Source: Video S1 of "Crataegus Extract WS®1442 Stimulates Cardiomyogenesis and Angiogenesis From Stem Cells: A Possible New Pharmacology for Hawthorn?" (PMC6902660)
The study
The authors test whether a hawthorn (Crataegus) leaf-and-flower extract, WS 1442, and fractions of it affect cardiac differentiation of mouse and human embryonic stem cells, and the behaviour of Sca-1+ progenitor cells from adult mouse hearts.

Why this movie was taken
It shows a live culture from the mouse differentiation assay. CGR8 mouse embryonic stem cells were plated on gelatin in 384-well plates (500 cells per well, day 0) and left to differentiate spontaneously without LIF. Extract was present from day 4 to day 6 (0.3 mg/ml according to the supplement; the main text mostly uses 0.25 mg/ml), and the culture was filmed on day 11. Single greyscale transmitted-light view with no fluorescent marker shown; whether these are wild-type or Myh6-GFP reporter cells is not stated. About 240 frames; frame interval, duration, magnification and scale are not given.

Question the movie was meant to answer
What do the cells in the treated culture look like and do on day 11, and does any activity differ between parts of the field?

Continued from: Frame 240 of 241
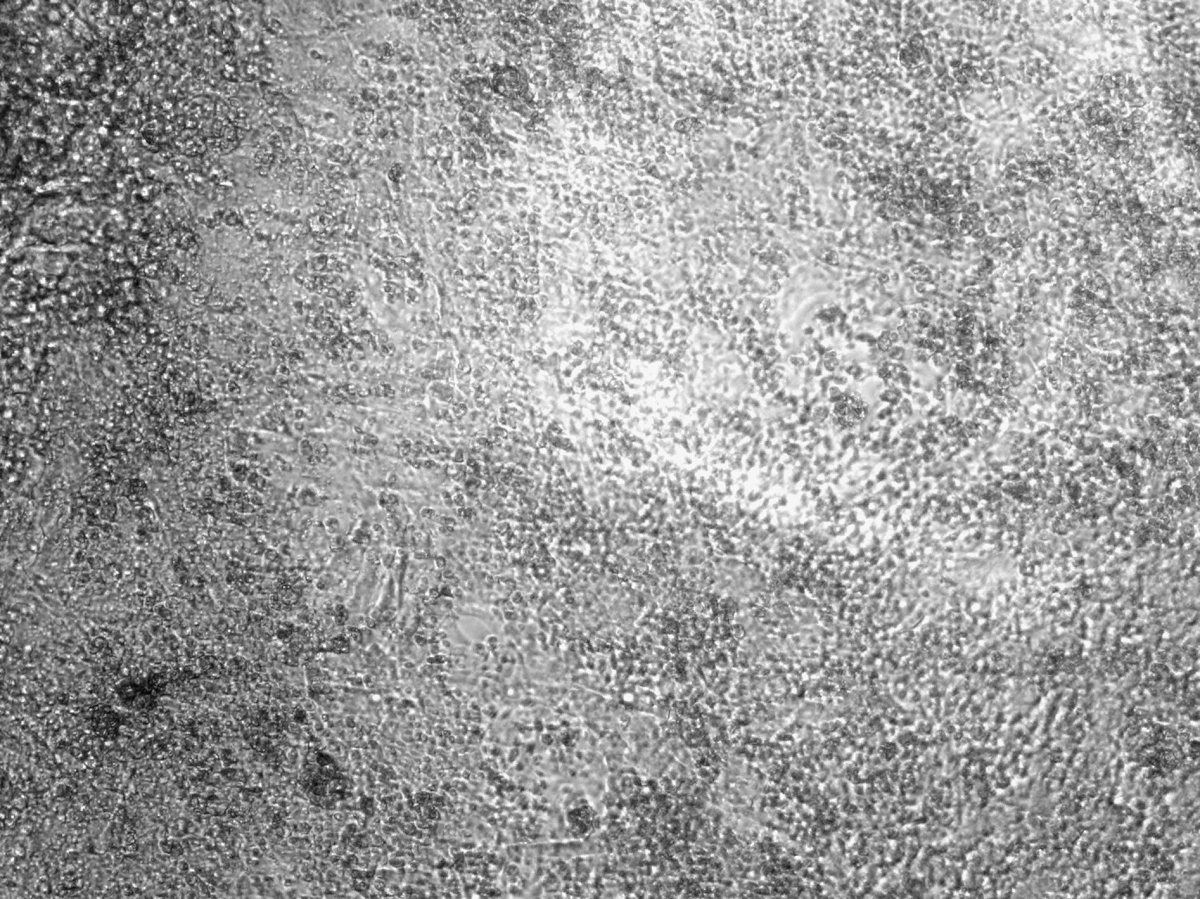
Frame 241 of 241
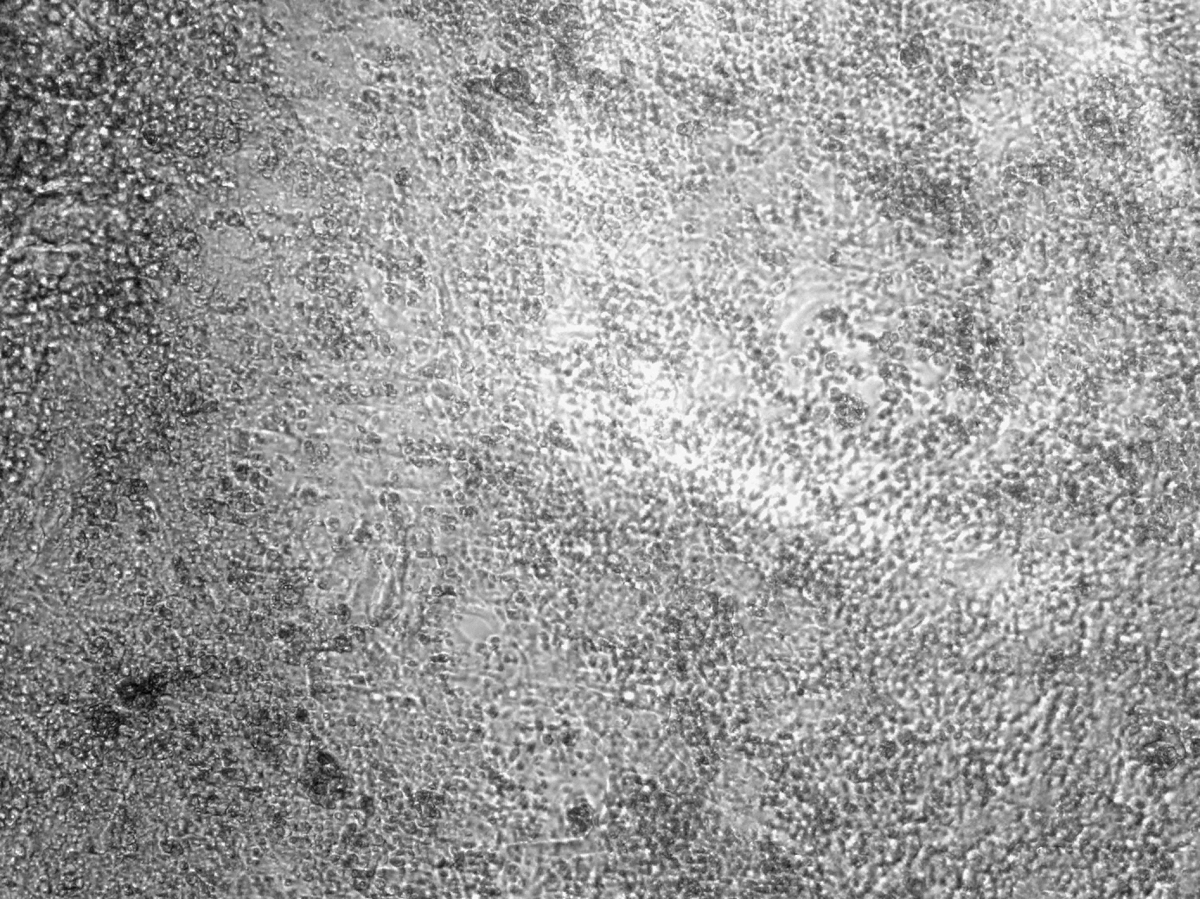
The contracting tissue starts one more twitch in the last frame step, about nine frames after the one at 232, so the rhythm continues to the end. The movie stops while this beat is still spreading: cells on the far side and in the middle are almost fully displaced, the thinner zone is about two-thirds of the way and the thick edge only about a third. The dense round cell at the border has begun to move toward the middle, by less than in earlier full twitches, and the elongated cells and smooth patch move the same way.

The small pull near the thick edge should therefore be read as an early moment in the beat and not as weaker contraction. Far-side cells move back toward the middle as this side closes in, so this is shortening and not drift. The sequence again fits excitation passing through coupled cardiomyocytes from the far side, with calcium release and shortening following it locally. Release is not seen. The activity remains cardiomyocyte-like, without evidence here for the extract's role.

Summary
By day 11 the stem cells have become an uneven tissue that beats like heart muscle across nearly the whole field. Spontaneous depolarisation probably admits calcium, stores release more, sarcomeres shorten, and calcium removal lets elastic matrix and neighbouring cells restore resting length. The first twitch comes at frame 5 and is over by frame 8. Twenty-six beats follow one another through frame 232, eight to just over ten frames apart, each lasting about two frames with quiet between them, and a last one starts at 241. In each beat the thinner zone and the piled-up mass at the thick edge move toward the middle, while far-side cells move the opposite way, supporting active shortening between them. Where a frame catches the onset, as at 31, 56, 184 and 222, the far side contracts first and the thick edge follows, so excitation probably sweeps across the sheet through gap junctions. Resting form stays nearly unchanged, arguing against contracture or detachment.

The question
Partly. The treated culture holds crowded round cells, elongated cells and dense clumps, and it contracts repeatedly and in a coordinated way, as cardiomyocytes would. The twitches and releases at frames 193–196 and 203–206 show this best. Activity does differ across the field in timing and size: the far side leads, shortening is greatest in a band beside the piled-up mass and in patches farther across, and a clump near the thick edge and a dark patch on the far side of the middle stay nearly still. Frames 184 and 185 show the wave; 203 and 204 contrast relaxed and contracted tissue. The movie cannot fully separate active muscle from passively pulled cells, confirm cardiac identity, or give beats per minute. The paper's other movie also shows a treated culture, so no untreated comparison is available and the extract cannot be shown to have caused or increased beating.

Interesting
Every beat caught at its onset starts on the same far side, and the front crosses in roughly half a frame interval. I am fairly confident of the order, but not of the speed, since neither scale nor frame interval is given. The leading cells may lie beyond the field. Calcium or voltage imaging at a higher frame rate would locate them; in other mouse stem-cell cardiomyocytes, conduction is slow and coupling weak (PMC4585316).

Beats come about 8.5 frames apart until frame 73, then, after a gap of a little over ten, about 9.3 apart, with longer pauses before frames 148 and 204. The pacemaker-like drive may be slowing slightly or simply irregular; the unchanged leading side argues against a shift of site. Confidence in the cause is low, because timing is coarse and frame intervals may vary. Longer recordings on microelectrode arrays, with funny-current or calcium-cycling blockers, would test this.

The outer piled-up mass spreads slightly as the band beside it shortens, so it is probably pulled rather than contracting. The two still areas may be non-cardiac, uncoupled, or too stiffly held to move. Calcium imaging, then troponin and connexin-43 staining of the same field, would distinguish these possibilities.

